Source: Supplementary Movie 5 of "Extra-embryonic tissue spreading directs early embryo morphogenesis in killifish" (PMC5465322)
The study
The authors film living embryos of the annual killifish Austrolebias nigripinnis during epiboly, when cell layers spread over the egg. Embryonic cells of the deep cell layer (DCL) lie at low density under a thin extra-embryonic surface epithelium, the enveloping layer (EVL). The authors combine imaging, perturbation and physical modelling to ask how the DCL spreads.

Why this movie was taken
It is part of the close-up description of DCL cells near the borders between EVL cells. The embryo expresses lifeact-GFP, which labels F-actin; no other treatment is stated. Each frame is a maximum projection of a confocal z-stack, with an inverted look-up table, so darker means more signal. The straight black lines are EVL cell borders; the view is centred on one DCL cell. Single panel, one frame every 3 min, 20 frames; no clock is printed and the exact stage is not stated. Scale bar 30 µm.

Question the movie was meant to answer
How do DCL cells and their F-actin behave near EVL cell borders, and does anything differ at the borders compared with elsewhere?

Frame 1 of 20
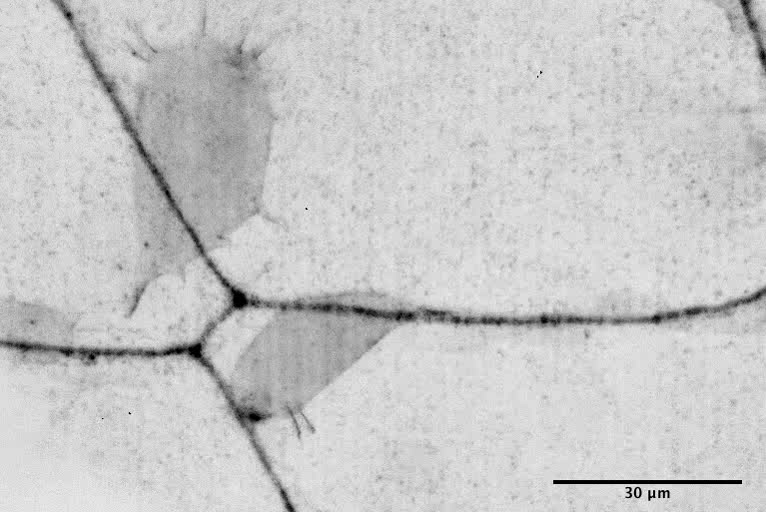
The deep cells here are crawling between two surfaces: the EVL epithelium above and, as known from other annual killifish embryos, the yolk syncytial layer below (PMC10067630). The EVL is a sheet of very large, flat cells sealed by junctions. Lifeact marks the F-actin belts along those junctions, with the densest F-actin where borders meet. In zebrafish, tension builds in the EVL as an actomyosin band in the yolk syncytial layer pulls it over the yolk (PMC13377027), so these belts probably carry load. DCL cells move by extending actin-rich filopodia and lamellipodia, attaching, and contracting behind. With so few neighbours, a DCL cell probably gets much of its grip and guidance from the EVL underside, to which zebrafish deep cells adhere through E-cadherin (PMC3008747), so the movie asks whether borders are special places for its actin.

At the start, two DCL cells already lie across EVL borders. The upper one extends a fan of filopodia from one end and tapers into thin, pointed attachments at the other, suggesting a polarised cell. The lower cell spans the border beside the junction vertices. Its smooth, straight sides suggest it is stretched between anchor points. Its strongest F-actin is a compact patch where its tip meets a second EVL border, with fine filopodia beside it. That patch is probably an adhesive or protrusive site, though the projection could overlay border actin on cell actin. One frame cannot show whether it persists or pulls.

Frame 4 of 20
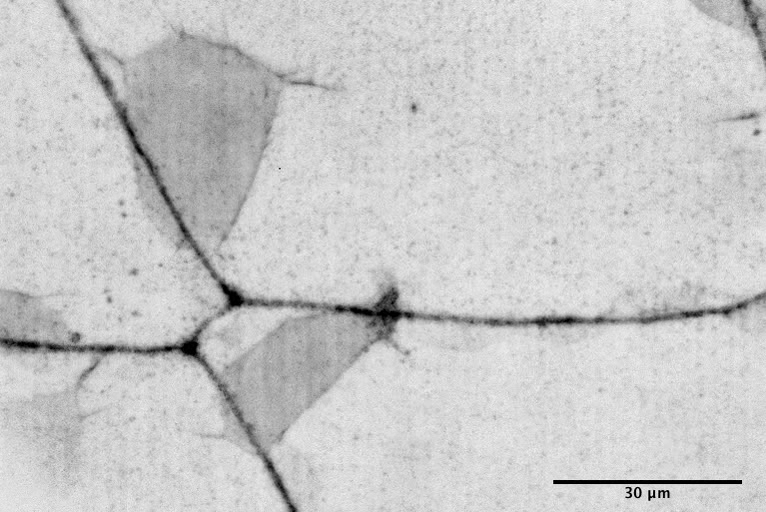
Over these 9 minutes the lower DCL cell switches its strongest actin activity from one end to the other while its body stays stretched between the same two EVL borders. The first patch proved short-lived: within 3 minutes the cell pushed filopodia and an actin-dense tip across that border, then a thin lamella. By now most of this has withdrawn, leaving a narrow rim and a fine filopodium, and the border there is back to its usual density. That favours actin in the DCL cell over a lasting EVL junction feature. Meanwhile the opposite end drew back slightly, then built a dense, ruffled patch straddling its own border. Probably each contact is a site of rapid actin assembly, perhaps with contraction; lifeact alone cannot show adhesion or force.

The upper cell lost its pointed trailing attachments and pulled that end in along the border. Its fan of filopodia gave way to a few corner protrusions joined by straighter edges, suggesting tension between anchors.

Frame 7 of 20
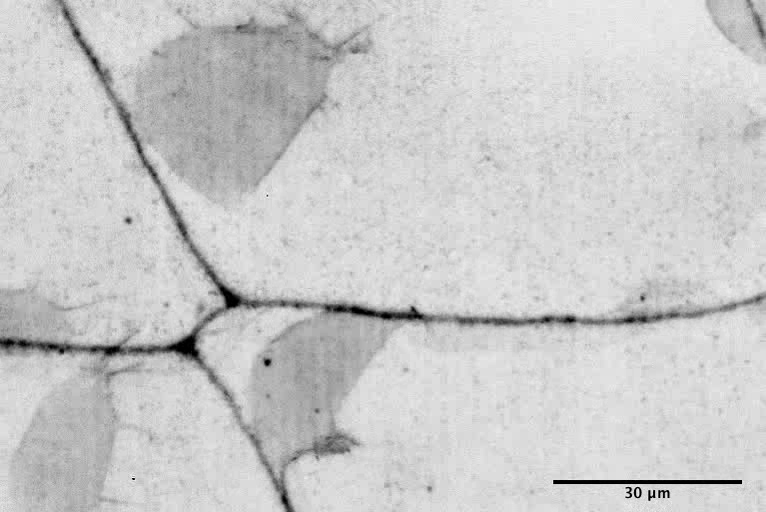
The two DCL cells now behave differently at EVL borders: the upper one leaves its border, while the lower one keeps contact with two. The upper cell concentrates filopodia and brief dense actin bursts at the corner facing away from the border, under the middle of an EVL cell. Its trailing side then clears most of the border, with front and rear each shifting about 7 µm in 9 minutes. That fits protrusion at the front with contraction and release behind, and shows that strong actin assembly does not require a border.

The lower cell's ruffled patch opened into a thin lamella with filopodia across the border, then withdrew. At its opposite end, a small spot on the other border grew into a dense patch, which became a ruffle off the border. The actin-lined, concave edge between this ruffle and the tip still at the border suggests tension between two grips. So its activity alternates between ends, probably as competing protrusions. A neighbour also extends filopodia over a border.

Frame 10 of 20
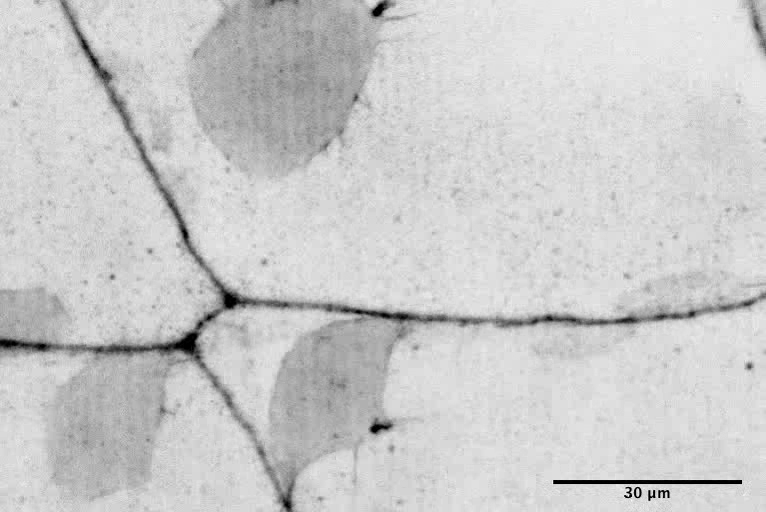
The lower DCL cell is turning its off-border protrusion into a compact third grip while keeping hold of both EVL borders. Its ruffle first narrowed to a spike, then condensed within 3 minutes into a small, very dense F-actin patch, still present at frame 10 with a fine filopodium. The body widened toward it and the opposite side moved up about 3 µm, but the border tips barely shifted. The edges from the patch to each tip now bow inward, as expected if a contractile cortex pulls between three adhesions, though lifeact does not show myosin or adhesion.

The upper cell forms a similar patch at its leading corner, far from any border, while its rear advances about 9 µm and rounds off. Its side filopodia appear and are mostly withdrawn. The neighbour's body moves about 7 µm toward the junction vertex, into space its filopodia had reached. Dense patches therefore do not need a border. What may differ is how long contacts last: the lower cell's border tips have outlasted many protrusions.

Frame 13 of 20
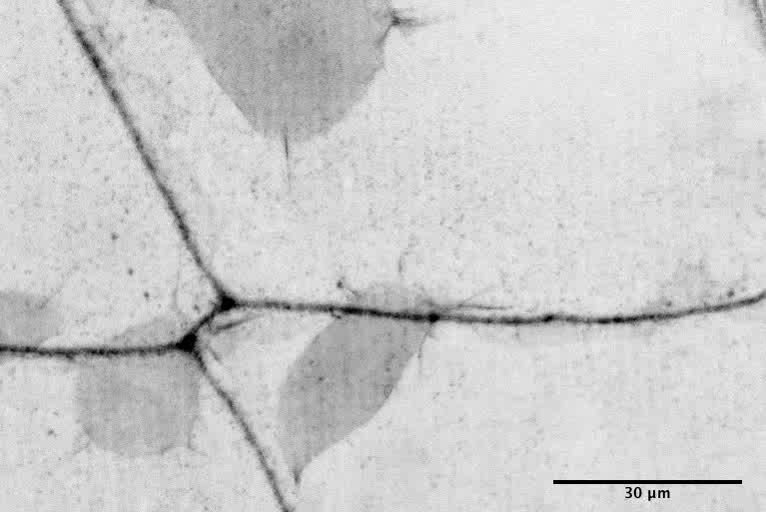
The lower DCL cell drops its off-border grip and commits to crossing the EVL border. Within 3 minutes the third patch was gone, leaving one filopodium on an actin-lined concave edge, while a dense F-actin burst with radiating filopodia erupted at the border tip. The burst then gave way to a short, dense streak about 3 µm beyond the border, and by frame 13 to a broad lamella there. The third corner retracted, and the cell is now a spindle pointing at its new front, probably because protrusions compete for actin and tension.

The opposite tip now sits about 3 µm off its border, without its dense spot, so the persistence I stressed earlier has limits: border contacts can be released. That border stayed within about 0.5 µm of its place as the tip let go, so this grip shows no sign of having bent the EVL junction.

The neighbour's body shifts about 5 µm toward the vertices, sending lamella and filopodia across the borders there. The upper cell's front is now out of view; its rear withdrew about 5 µm, leaving a fine fibre, probably a retraction fibre. The strongest burst here was at a border, but one case cannot show preference.

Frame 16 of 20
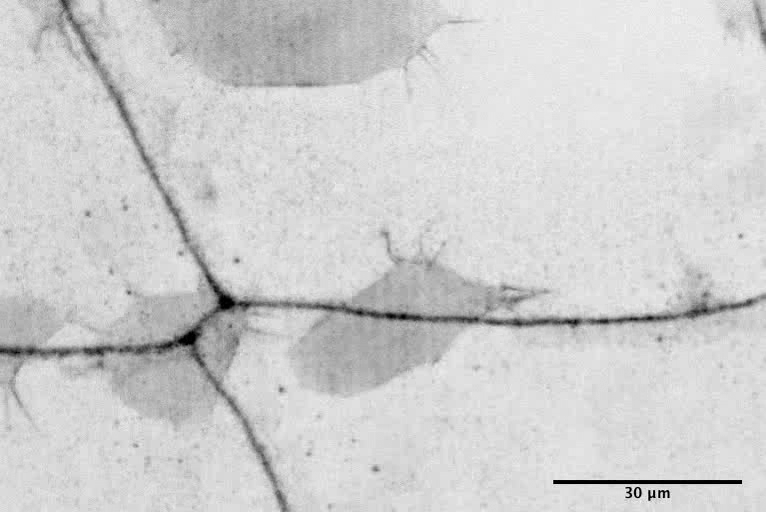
The lower DCL cell completes its switch from bridging two EVL borders to migrating under one. Its rear end shortens fast, by about 9 µm, and rounds off within 3 minutes, then creeps forward only about 2 µm per frame. This recoil-like jump followed by slow advance suggests a stretched cell losing its rear anchor.

At the front, dense F-actin first forms at and beside the border, then as one compact patch about 9 µm beyond it. By frame 16 that patch has given way to fine filopodia, and the share of the body across the border has risen from about a sixth to over 40%. The EVL border keeps its line and continuous F-actin, so it neither blocks the cell nor visibly bends. The off-border patch weakens the case for a border-only actin burst, though the border may still have served as a launching grip.

The neighbour shifts about 5 µm and now spreads beneath both vertices and three EVL cells. The visible rear of the upper cell withdraws about 9 µm, its fibre lost, leaving a straight, actin-lined edge, probably a contractile cortex under tension.

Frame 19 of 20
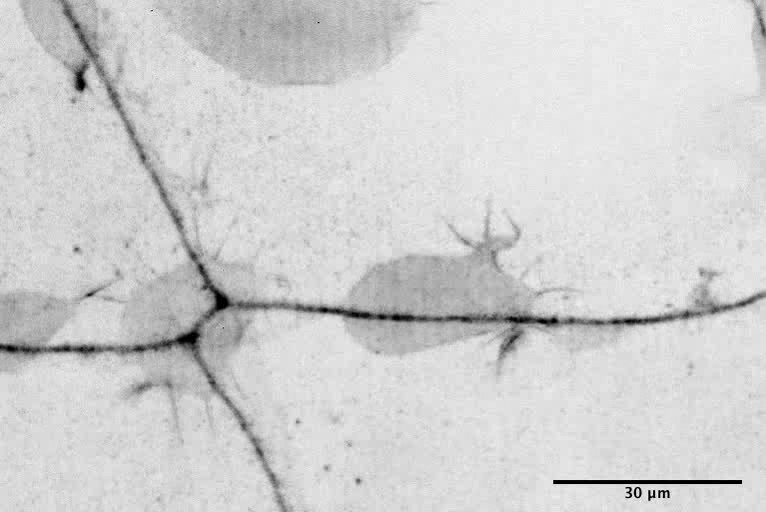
The lower DCL cell swings into line with the EVL border and travels along it while its body keeps sliding across. The angle between its long axis and the border falls from about 22° to 4° over these 9 minutes, and the share of the body beyond the border rises from about 43% to two thirds, so crossing and following the border go on together. Its front first makes a small forked lamella beside the border, then erupts into dense F-actin with radiating filopodia that reaches the border itself. Within 3 minutes that burst is gone, leaving branched filopodia on one flank, a dense streak across the border on the other, and the tip at the border. The rear's advance rises from about 1 to 3.5 µm per frame as the burst forms. This fits a front grip pulling the cell along, with the border perhaps acting as a track, although lifeact shows neither adhesion nor force.

The cell at the vertices thins one lobe into filopodia while spreading past the upper vertex, so it now underlies a fourth EVL cell. Another arriving cell builds a dense patch beside its border. The upper cell, of which only the rear is in view, loses its filopodia there and becomes smooth-edged. Border-associated bursts are recurring, but the earlier off-border patches still argue against exclusivity.

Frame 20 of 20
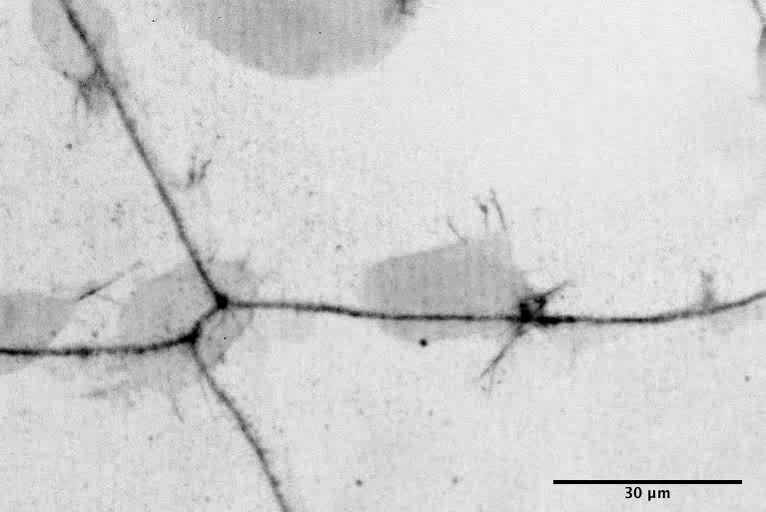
The lower DCL cell concentrates its F-actin at the EVL border again. In 3 minutes its tip, already there, builds a dense, branched patch straddling the junction, as strong as any of its earlier ones. Border signal just ahead thickens too, though the projection cannot separate cell from EVL actin. A faint, thin lamella also projects from the border ahead of the tip. Similar faint fringes have lain along this border throughout, so they could be basal protrusions that EVL cells send under their neighbours, as in zebrafish (PMC2700972), or a thin DCL cell; either could offer the tip a grip.

The off-border flank protrusion collapses, leaving thin, seemingly disconnected filopodial remnants and straight edges meeting at a blunt corner. The dense streak across the border gives way to a thin, rearward-pointing process. The rear advances about 3 µm, keeping its recent pace, and about three quarters of the body now lies beyond the border, as expected if the front grips the border and the cell contracts toward it while still crossing.

The cell arriving on the other border turns its compact patch into a small lamella with filopodia reaching that border, while the upper cell regains dense actin far from any visible border. Borders therefore look like recurrent, possibly favoured sites for actin assembly, and at times tracks, but not required ones. Testing preference would need counts across many cells, and traction would need force measurements.

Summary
DCL cells crawl beneath the EVL by repeatedly building and dismantling actin-rich protrusions. Some sites seem to hold long enough for the cell to stretch between them and pull its body forward, though lifeact shows neither adhesion nor force. At 0 min the central cell spanned two EVL borders, and by 9 min its strongest F-actin had switched ends. From 18 to 27 min an off-border ruffle condensed into a third apparent grip, which was lost by 30 min as a burst, and then a lamella, formed at one border. The opposite end was off its border by 36 min and recoiled about 9 µm in the next 3 min. The cell then slid across the remaining border while turning to travel along it: from 36 to 57 min the share of its body beyond the border rose steadily from about a sixth to three quarters, and its axis swung from about 50° to nearly parallel. It built a dense patch on that border at 57 min. The upper cell had cleared most of its border by 18 min and migrated away under an EVL cell until its front left the view. A neighbour reached the vertices by 36 min and stayed to the end. EVL borders remained continuous and were not visibly bent, even where the tip let go.

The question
The movie answers the question partly. It clearly shows DCL cells contacting, straddling, crossing and following EVL borders, with short-lived F-actin patches at protruding ends (frames 1, 13 and 20). At borders, the central cell's contacts often outlasted its other protrusions, and its strongest bursts (frames 6, 11 and 20) lay at or within about 2 µm of a border; patches well away from borders (frames 8, 10 and 15) were roughly 40 to 60% as strong. The neighbour also lingered at the vertices (frames 13 to 20). Borders are therefore probably favoured for actin assembly and perhaps grip. They are not required: off-border patches and ruffles formed too (frames 7 and 10), and the upper cell migrated away from borders. Few cells, overlapping EVL actin, which inflates the border signal, and no force readout leave preference and traction unproven.

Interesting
1. The central cell's protrusions alternated, and its rear released in a jump (36–39 min) after a new front formed. Ends may compete for actin, or share tension. I am moderately sure of the pattern, less of the cause. Test: faster imaging with a myosin reporter, and laser cuts of one tip.

2. The short EVL border between the vertices shrank gradually from roughly 10.5 to 8 µm. Most of this came after a DCL cell's protrusions reached it. This could be early EVL neighbour exchange, perhaps unrelated to the DCL cell. I have low to moderate confidence, since tilt could contribute. Test: longer movies, comparing short borders with and without DCL cells, plus junction ablation.

3. Faint, thin lamellae fringe the border the central cell follows, before and after it arrives. They could be EVL basal protrusions, known in zebrafish (PMC2700972), or thin DCL cells; if EVL, they might help make borders grippy. I am unsure which. Test: label EVL and DCL membranes separately, at high z-resolution, which would also show whether the filopodial pieces that look detached at 57 min are retraction remnants or still joined to the cell.

